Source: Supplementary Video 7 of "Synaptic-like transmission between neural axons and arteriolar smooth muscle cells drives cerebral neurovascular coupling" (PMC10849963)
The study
The authors use two-photon imaging and optogenetics in the cortex of living, anaesthetised mice to ask whether glutamatergic axons act directly on arteriolar smooth muscle cells (aSMCs), and whether the NMDA receptor subunit GluN1 (gene Grin1) in aSMCs matters.

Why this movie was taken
A focal laser line scan (in the methods 0.5 s, 20 Hz; 80 mW in the matching figure) targets an axon near a penetrating arteriole. Red is both ChR2-mCherry in CaMKIIα-positive neurons (light-gated channel) and rhodamine in blood plasma, which fills vessel lumens; green is GCaMP6s, brighter when neuronal calcium rises. The opening frame is labelled 'Axon'; the closing one 'Axon cKO', meaning Grin1 deleted in aSMCs. The first clip is presumably a littermate control; other clips may lie between. Image at left; at right, label text or plots of arteriolar diameter (magenta) and GCaMP6s ΔF/F0 (green) against time in seconds, with a dashed line probably marking photostimulation. Scale bar 5 µm. No clock is printed on the images.

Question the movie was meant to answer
What happens to axonal calcium and arteriole diameter around photostimulation, and does this depend on GluN1 in aSMCs?

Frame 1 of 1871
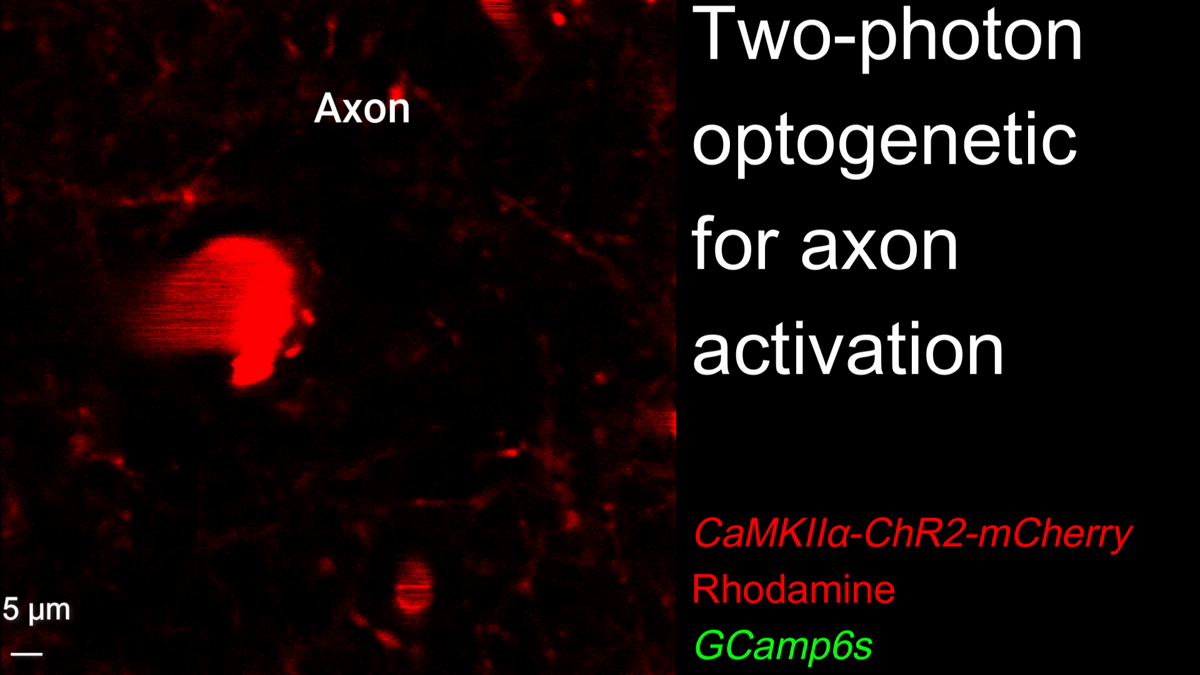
A penetrating arteriole carries blood into the cortex, and its diameter is set by the ring of smooth muscle around its endothelium. When that muscle relaxes, the lumen widens and local flow rises. In neurovascular coupling generally, active neurons are thought to reach this muscle mostly through intermediates such as nitric oxide, prostanoids and astrocytic signals. This experiment asks about a shorter route: glutamate from an axon beside the wall acting on GluN1-containing NMDA receptors in the muscle itself. Light-driven ChR2 should depolarise the axon, GCaMP6s should report the resulting calcium rise, and rhodamine-plasma should reveal any change in lumen width.

For now the system appears to be at rest, before any evident stimulation. Plasma fills the large lumen, and streaks within it and in a small nearby vessel, probably a capillary, fit red cells excluding dye as they flow past during the scan. Thin, beaded ChR2-mCherry processes cross the neuropil, and a few bright spots hug the arteriole within a few micrometres of the lumen, separated by a narrow dark rim where the unlabelled wall should lie. They are probably axonal varicosities, though this frame cannot show synaptic contact. No GCaMP6s signal is visible, which fits low axonal calcium unless that channel is not displayed here. One frame cannot establish vascular tone.

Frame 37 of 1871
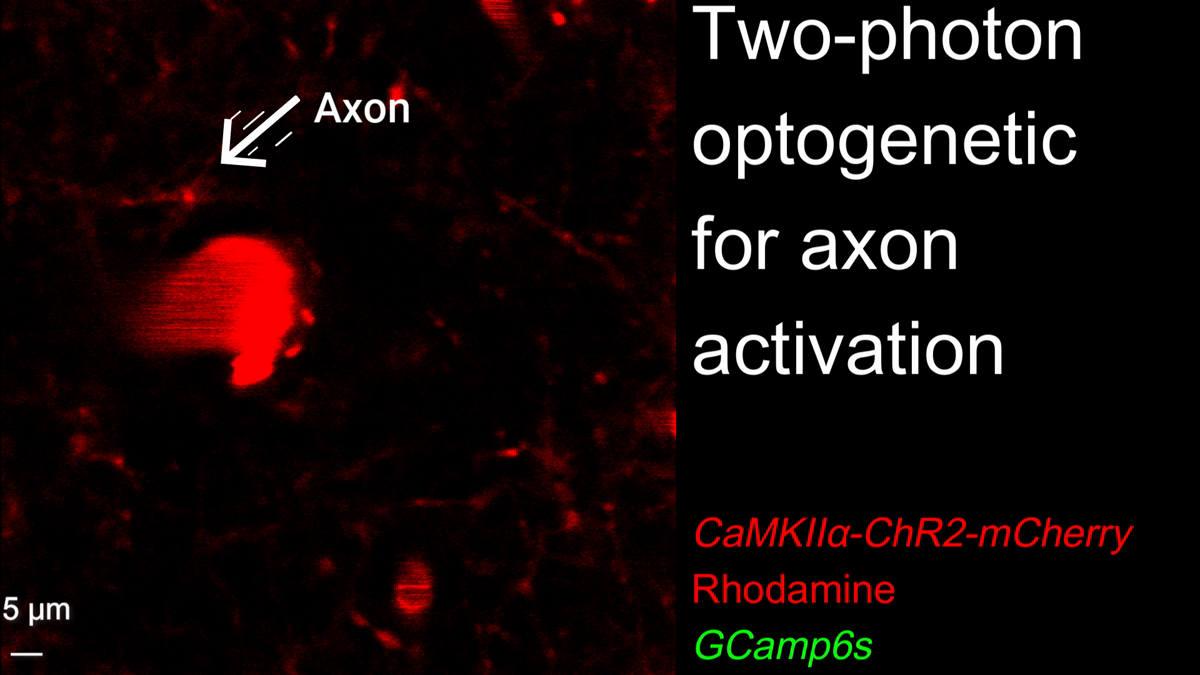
The arteriole and neuropil show no physiological change here. Even the streaks that flowing red cells leave in the lumen stay the same, so this is most likely one held image, and the steadiness says nothing about vascular tone or resting calcium.

What is new is which axon is meant to drive the vessel. The arrow picks out a thin ChR2-mCherry process with a bright swelling, roughly 7–8 µm from the plasma-filled lumen, rather than the spots closer to the wall that I emphasised earlier. Faint processes converge on the swelling, one of them running toward the wall. It could be a varicosity or branch point, or simply fibres crossing in the optical section.

If the swelling is a release site, glutamate would have to act across a gap of several micrometres, unless a branch reaches the muscle outside this plane. In brain tissue generally, uptake by astrocytes limits glutamate spread, so a closer contact would make direct signalling more plausible.

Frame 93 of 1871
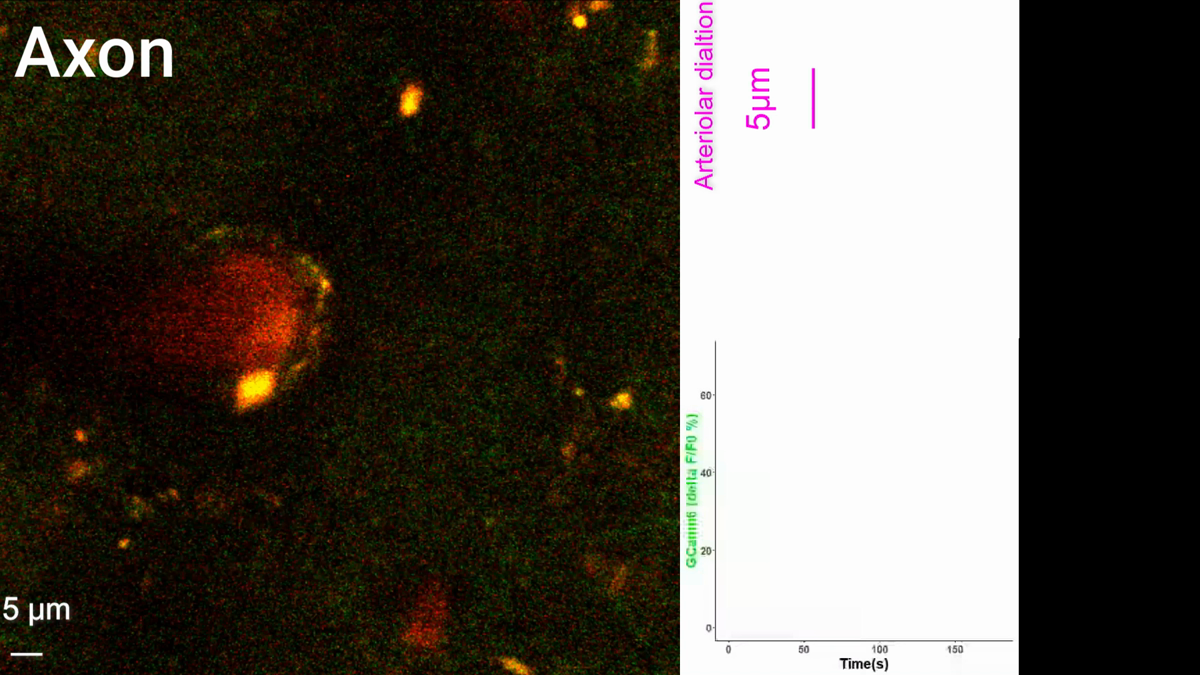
The arteriole and its surrounding axons are now in the live recording, apparently before stimulation: both plots are still empty, so neither a calcium response nor a diameter change has been reported. The dimmer, grainier plasma comes with a new acquisition or display setting, so it does not indicate constriction or lost flow.

With the GCaMP6s channel visible, the neuropil gives only a weak, diffuse signal, compatible with low resting calcium. The targeted axon is not distinguishable above it, so its activity will have to be judged mainly from the trace.

A beaded rim along the vessel wall and a bright body at the lumen's edge emit in both channels. My earlier reading of the wall-hugging spots as axonal varicosities now looks less secure: they could be axons carrying both ChR2-mCherry and GCaMP6s, but perivascular macrophages or autofluorescent deposits are also plausible, especially for the bright body. Steady brightness during stimulation would favour the latter.

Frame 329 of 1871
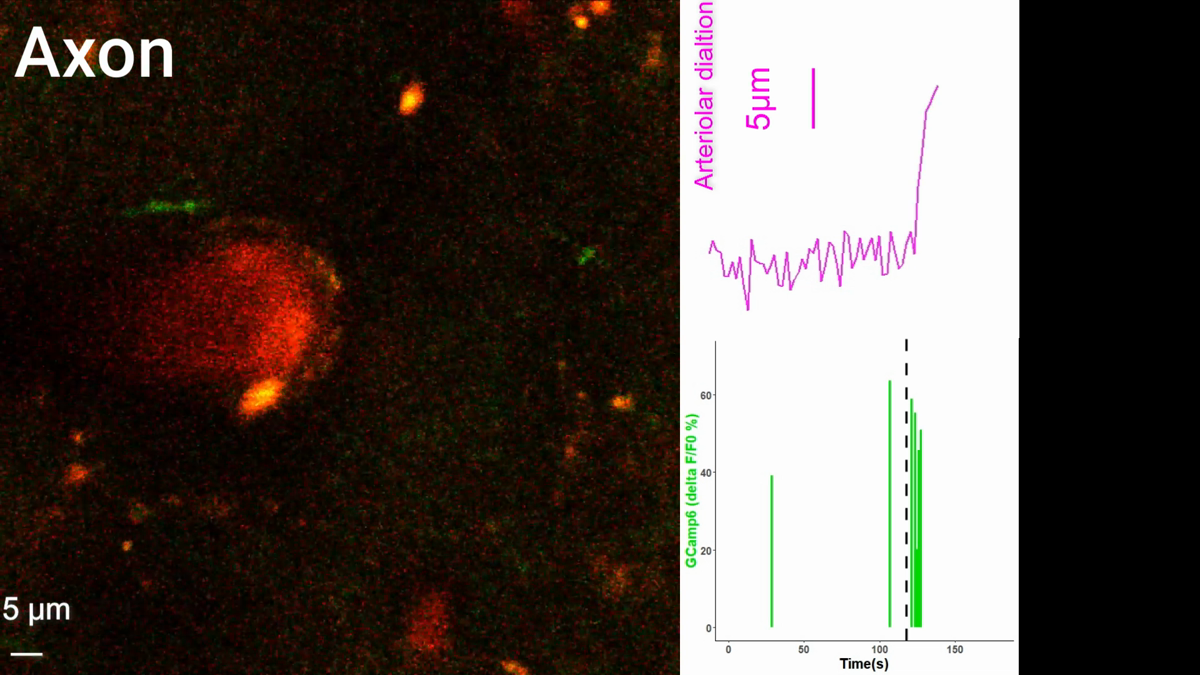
The targeted axon has raised its calcium and the arteriole is dilating. Once live imaging resumes after the light, a stretch of axon roughly 14 µm long beside the wall, undetectable before, lights up in GCaMP6s within about 3 s and stays lit, which should favour glutamate release. A second, distant spot also lights up, so activity may not be confined to the target.

The lumen keeps its resting width at first, then widens about 13 s after the fibre lights, from roughly 19 to 22.5 µm, and the body on the wall shifts outward, so the muscle is probably relaxing. The trace shows a calcium cluster of about 50–60% ΔF/F0 starting a few seconds after the dashed line, and a climb in diameter of more than twice the 5 µm bar, several times the visible widening. Two earlier plotted calcium events had no clear dilation, but the fibre did not visibly brighten with either, so they say little about a threshold.

This order fits axon-to-muscle signalling, but the delay is long beside the 1–2 s onset usual in rodent neurovascular coupling (PMC11369082), leaving room for slow build-up or for astrocytes and nitric oxide. Visible light alone can also dilate arterioles in mice without opsins (PMC5290324), so a direct laser effect remains possible. The wall-associated body did not gain GCaMP6s signal, favouring a macrophage or autofluorescence over a responding axon.

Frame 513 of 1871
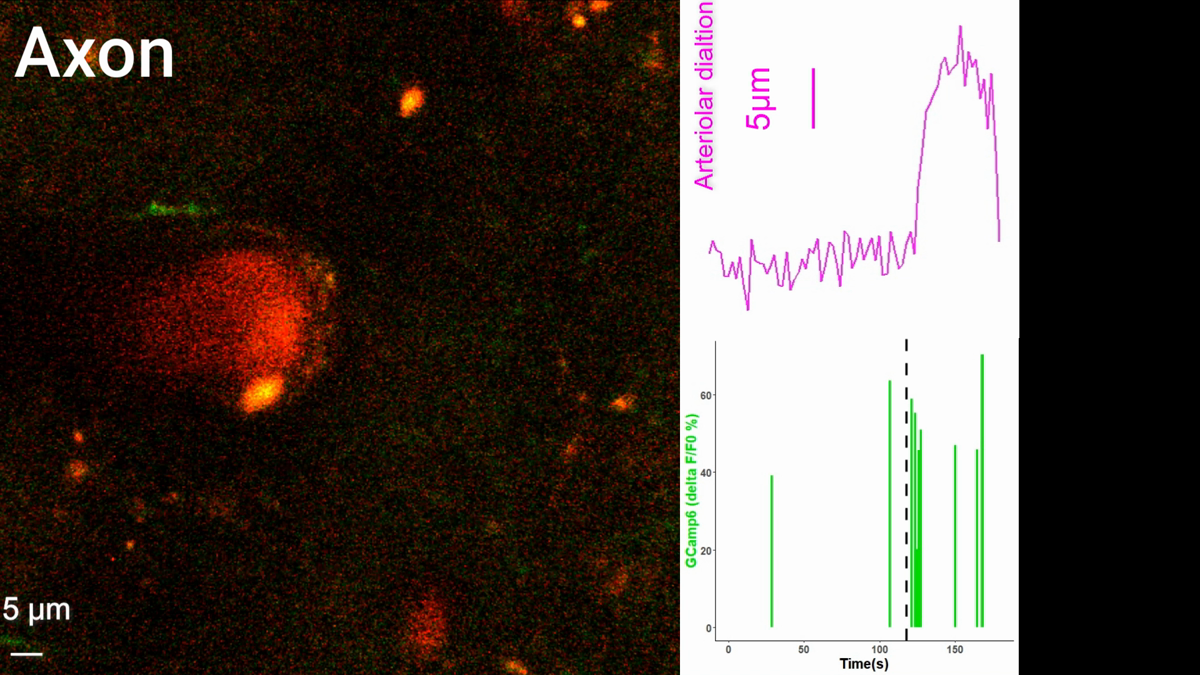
The arteriole reaches its peak dilation and then constricts again, as expected if the smooth muscle regains tone. By the trace, diameter peaks about 35 s after the dashed line, stays high with fluctuations for roughly another 20 s, then falls steeply to near baseline by about 180 s. The lumen itself gives back half to two-thirds of its gain, from about 22.5 to 20.3 µm against a resting 19 µm, so recovery is real but incomplete. The plotted peak rise, near 18 µm, would almost double this lumen, so its size needs caution. The image is then essentially held, so whether recovery completes is unknown.

The axon stays GCaMP6s-bright beside the wall throughout, at least as bright at the end as during the early burst, although the trace shows only separate events, three of them late and the largest near 70%. The plotted bars may be thresholded peaks of a sustained calcium rise. Constriction while the fibre is still lit means that raised axonal calcium does not by itself hold the vessel open: release may have run down, the muscle may have become less responsive, or the lasting glow may reflect laser stress of the fibre rather than ongoing firing. The distant active spot has faded, so its activity was brief.

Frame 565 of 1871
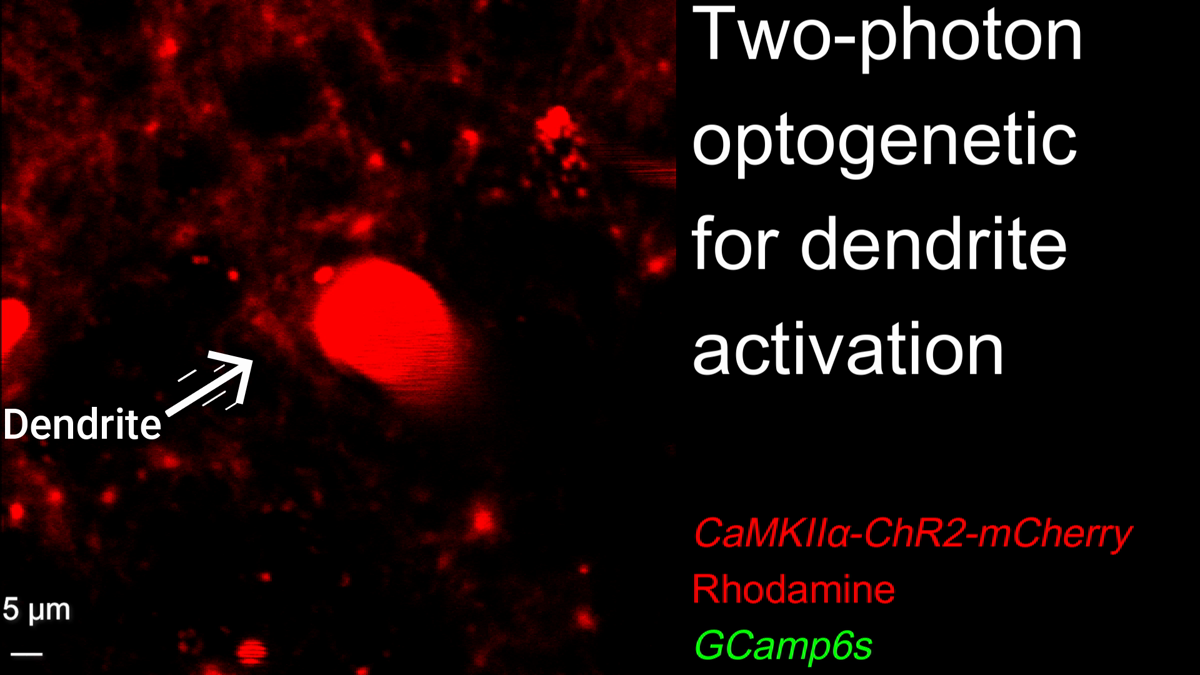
The experiment now moves to a different arteriole and asks whether the part of the neuron that is excited matters. The arrow marks a faint ChR2-mCherry process, labelled a dendrite, running through the neuropil roughly 5–10 µm from a plasma-filled lumen about 22 µm across. Its identity rests on the label, because this section shows no spines or parent soma.

ChR2 should depolarise either compartment, but axon terminals are the usual sites of vesicular glutamate release, while dendrites mainly receive it. A weaker dilation here would therefore support axonal output and argue against laser heating as the cause of the earlier response. The comparison is not perfectly clean: pyramidal neurons can produce vasoactive prostanoids, and dendritic depolarisation could spread to the soma and fire the axon.

No response can be judged yet. Even the blood-flow streaks are frozen, indicating a held image, and no GCaMP6s signal is visible. The first arteriole's recovery is not followed further.

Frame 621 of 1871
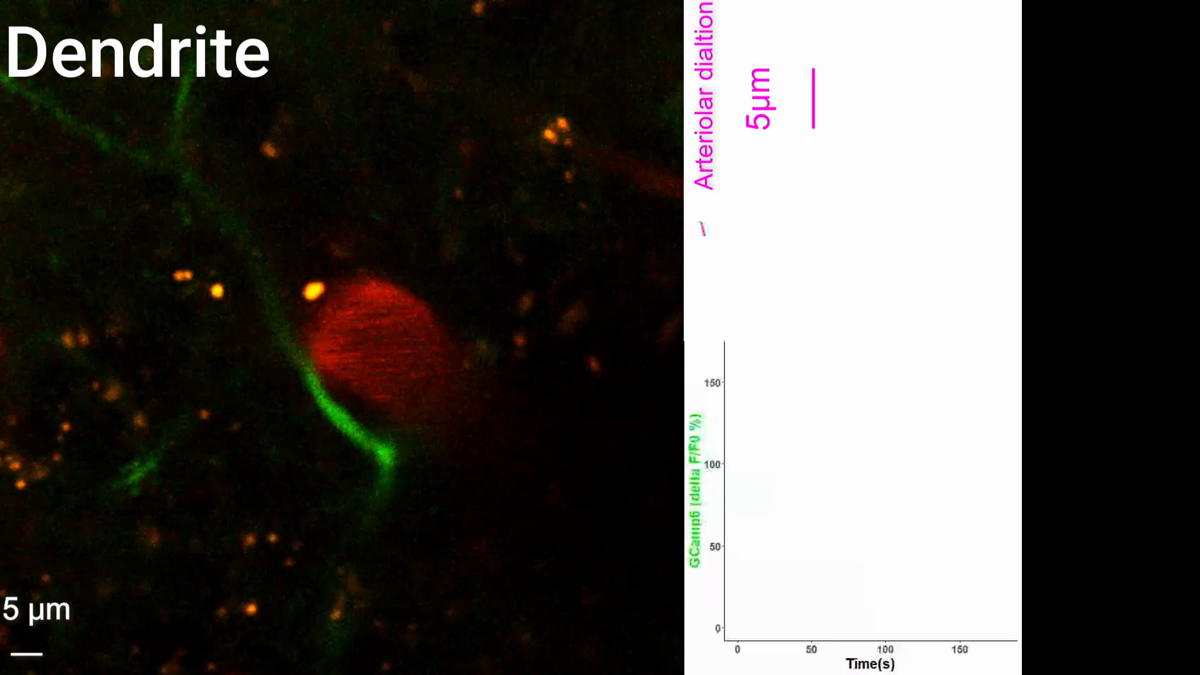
The dendrite already carries a strong GCaMP6s signal as the recording begins, apparently before stimulation: the diameter trace shows only a short first stroke and no calcium event is plotted. A smooth, forked process about 3 µm thick now crosses the neuropil, which supports the dendrite label better than the earlier section did. It also passes within a micrometre or two of the plasma-filled lumen, so my 5–10 µm estimate was too large, and distance alone would not explain a weak vascular response.

The brightest stretch, about 20 µm long, lies beside the wall. It could be a local spontaneous calcium event, or just the part best in focus or richest in indicator; one live view cannot separate these. ChR2-mCherry is not distinguishable in the dendrite here, so its drive must be shown by a rise after the light. The lumen is still roughly 22 µm wide, with no evident dilation. Puncta bright in both channels, including one at the wall, are probably autofluorescent granules.

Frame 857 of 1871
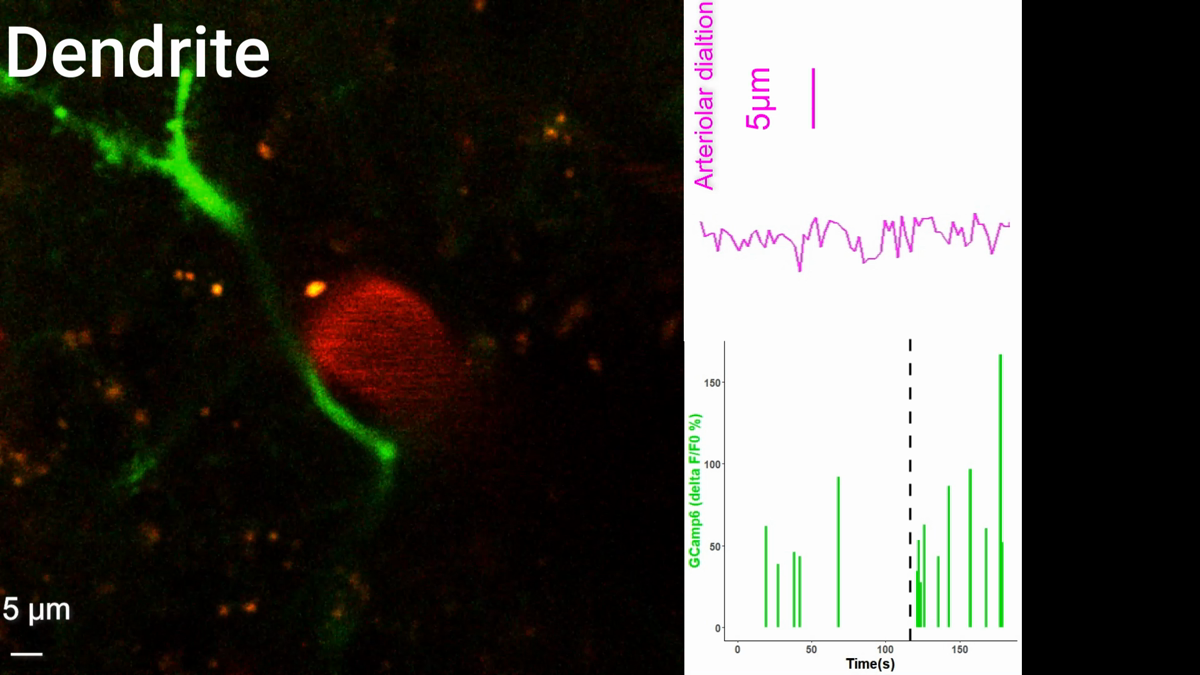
The dendrite becomes more active after photostimulation, but the arteriole does not dilate. Five calcium events precede the dashed line at about 117 s. A tight cluster follows within 4–9 s, and small spots along the branches beyond the fork flicker from the first live frames onward while the fork stays dim. Further events culminate in one near 165% ΔF/F0, a minute after the light and so perhaps driven by ongoing synaptic input or spiking. Diameter only fluctuates around baseline and the lumen keeps its width to within about 0.3 µm, well past the 35 s at which the first arteriole peaked, although the last event has too little follow-up to judge.

GCaMP6s now flares about sevenfold at the fork and spreads into its rough-edged, probably spiny branches, while the trunk below and the stretch beside the wall stay as they were. That steady stretch was therefore probably resting signal, not the local event I considered, and the large calcium rise is confined to the fork and branches.

Dendritic calcium is evidently not enough here, consistent with a need for axonal release. But the stimulation arrow points near the fork, roughly 30 µm from the lumen, so, contrary to my last note, distance remains a confound and perivascular heating is not well controlled.

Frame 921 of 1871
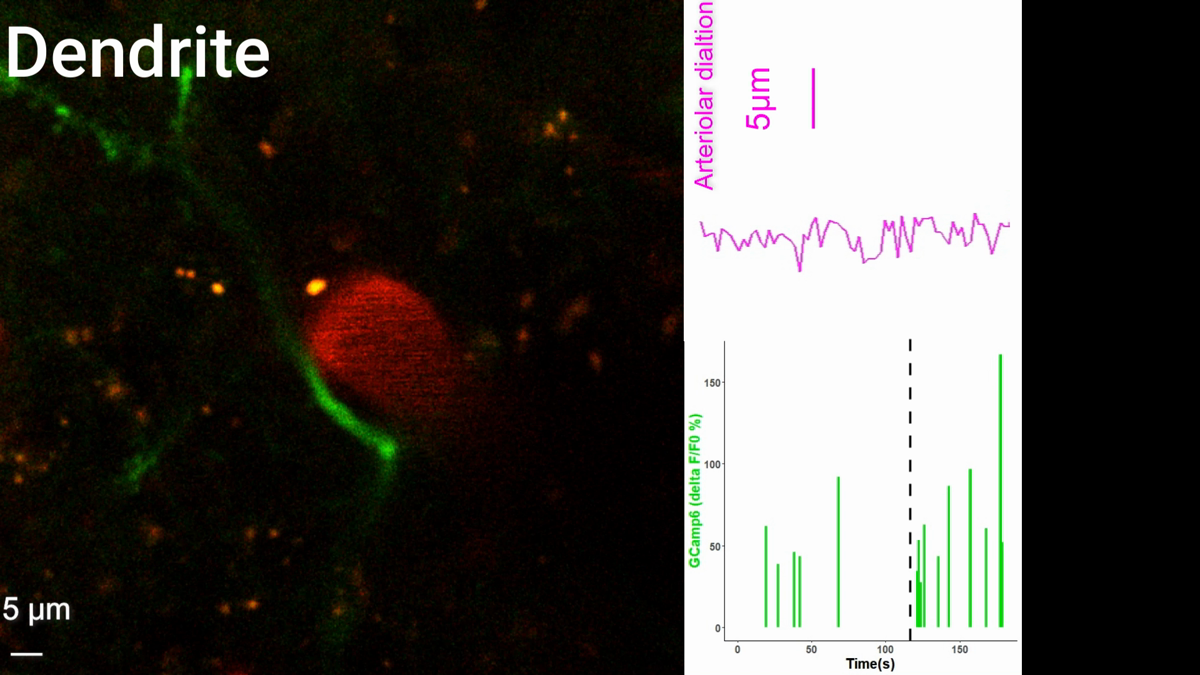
The dendrite clears its calcium load at the fork while the arteriole stays undilated. The flare lasts only about 3–9 s, then drops to a faint outline, leaving dim beaded branches and a nearly dark trunk. So this was a brief transient, probably the roughly 165% event in the trace, ending as calcium is pumped out and buffered and GCaMP6s releases it. The collapse with the surroundings still in focus shows that the brightness reported calcium rather than focal drift.

The stretch beside the wall hardly changed as the flare rose and fell, and most of it is well below the brightness that the fork reached, so display saturation does not explain its steadiness. This supports a local dendritic event, such as an NMDA spike or clustered synaptic input, over a spike invading the whole dendrite.

The lumen keeps its width, but both traces have already ended and the later part looks held, so a delayed vascular response to this last event cannot be excluded.

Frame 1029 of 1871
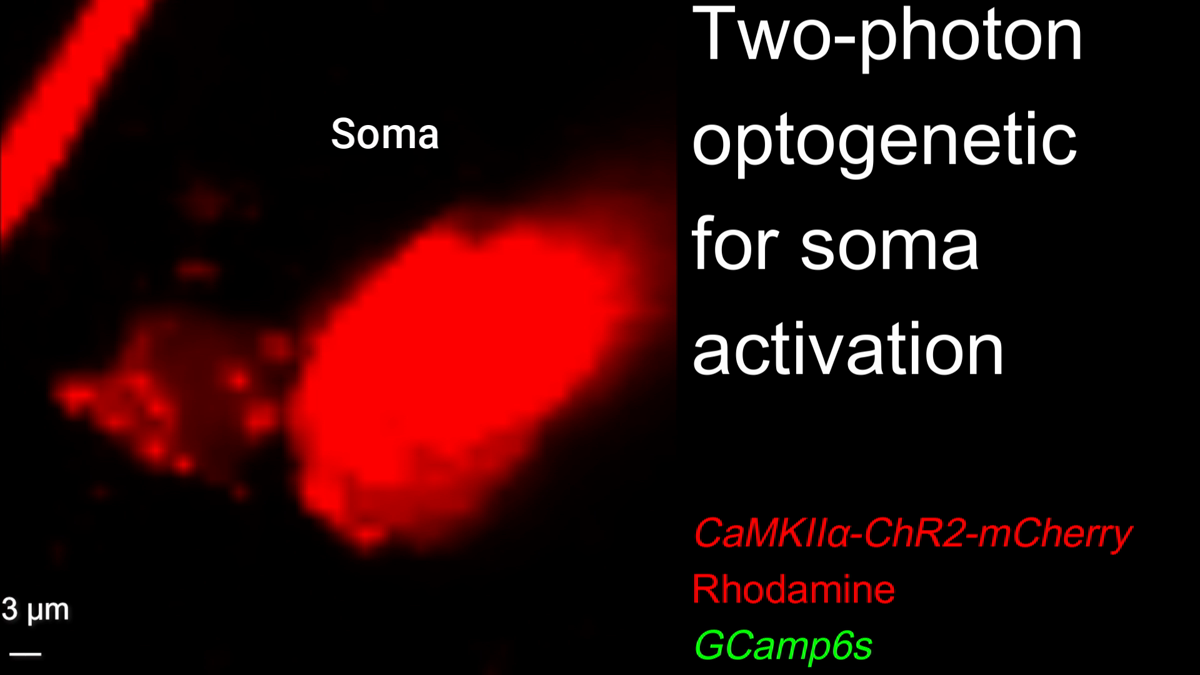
The experiment now moves to a neuron's cell body lying against another vessel, presumably an arteriole, and asks whether exciting the soma can dilate it. The dendrite clip ended with no further change, so its delayed-response question stays open.

The labelled soma, about 14 µm across, lies within roughly 1 µm of the plasma-filled lumen and tapers away from it, perhaps into a dendrite. Its dim interior and bright peripheral puncta fit ChR2-mCherry at the membrane or in aggregates, though lysosomal autofluorescence or boutons on its surface are possible. A narrow vessel nearby is probably a capillary.

This closeness makes the soma a better control for distance and perivascular heating than the dendrite. No dilation would favour local axonal release, because somatic spikes would travel to axon terminals that may lie elsewhere. Dilation would be ambiguous, since pyramidal neurons can also make prostanoids. Without visible GCaMP6s signal or a trace, no response can be judged yet.

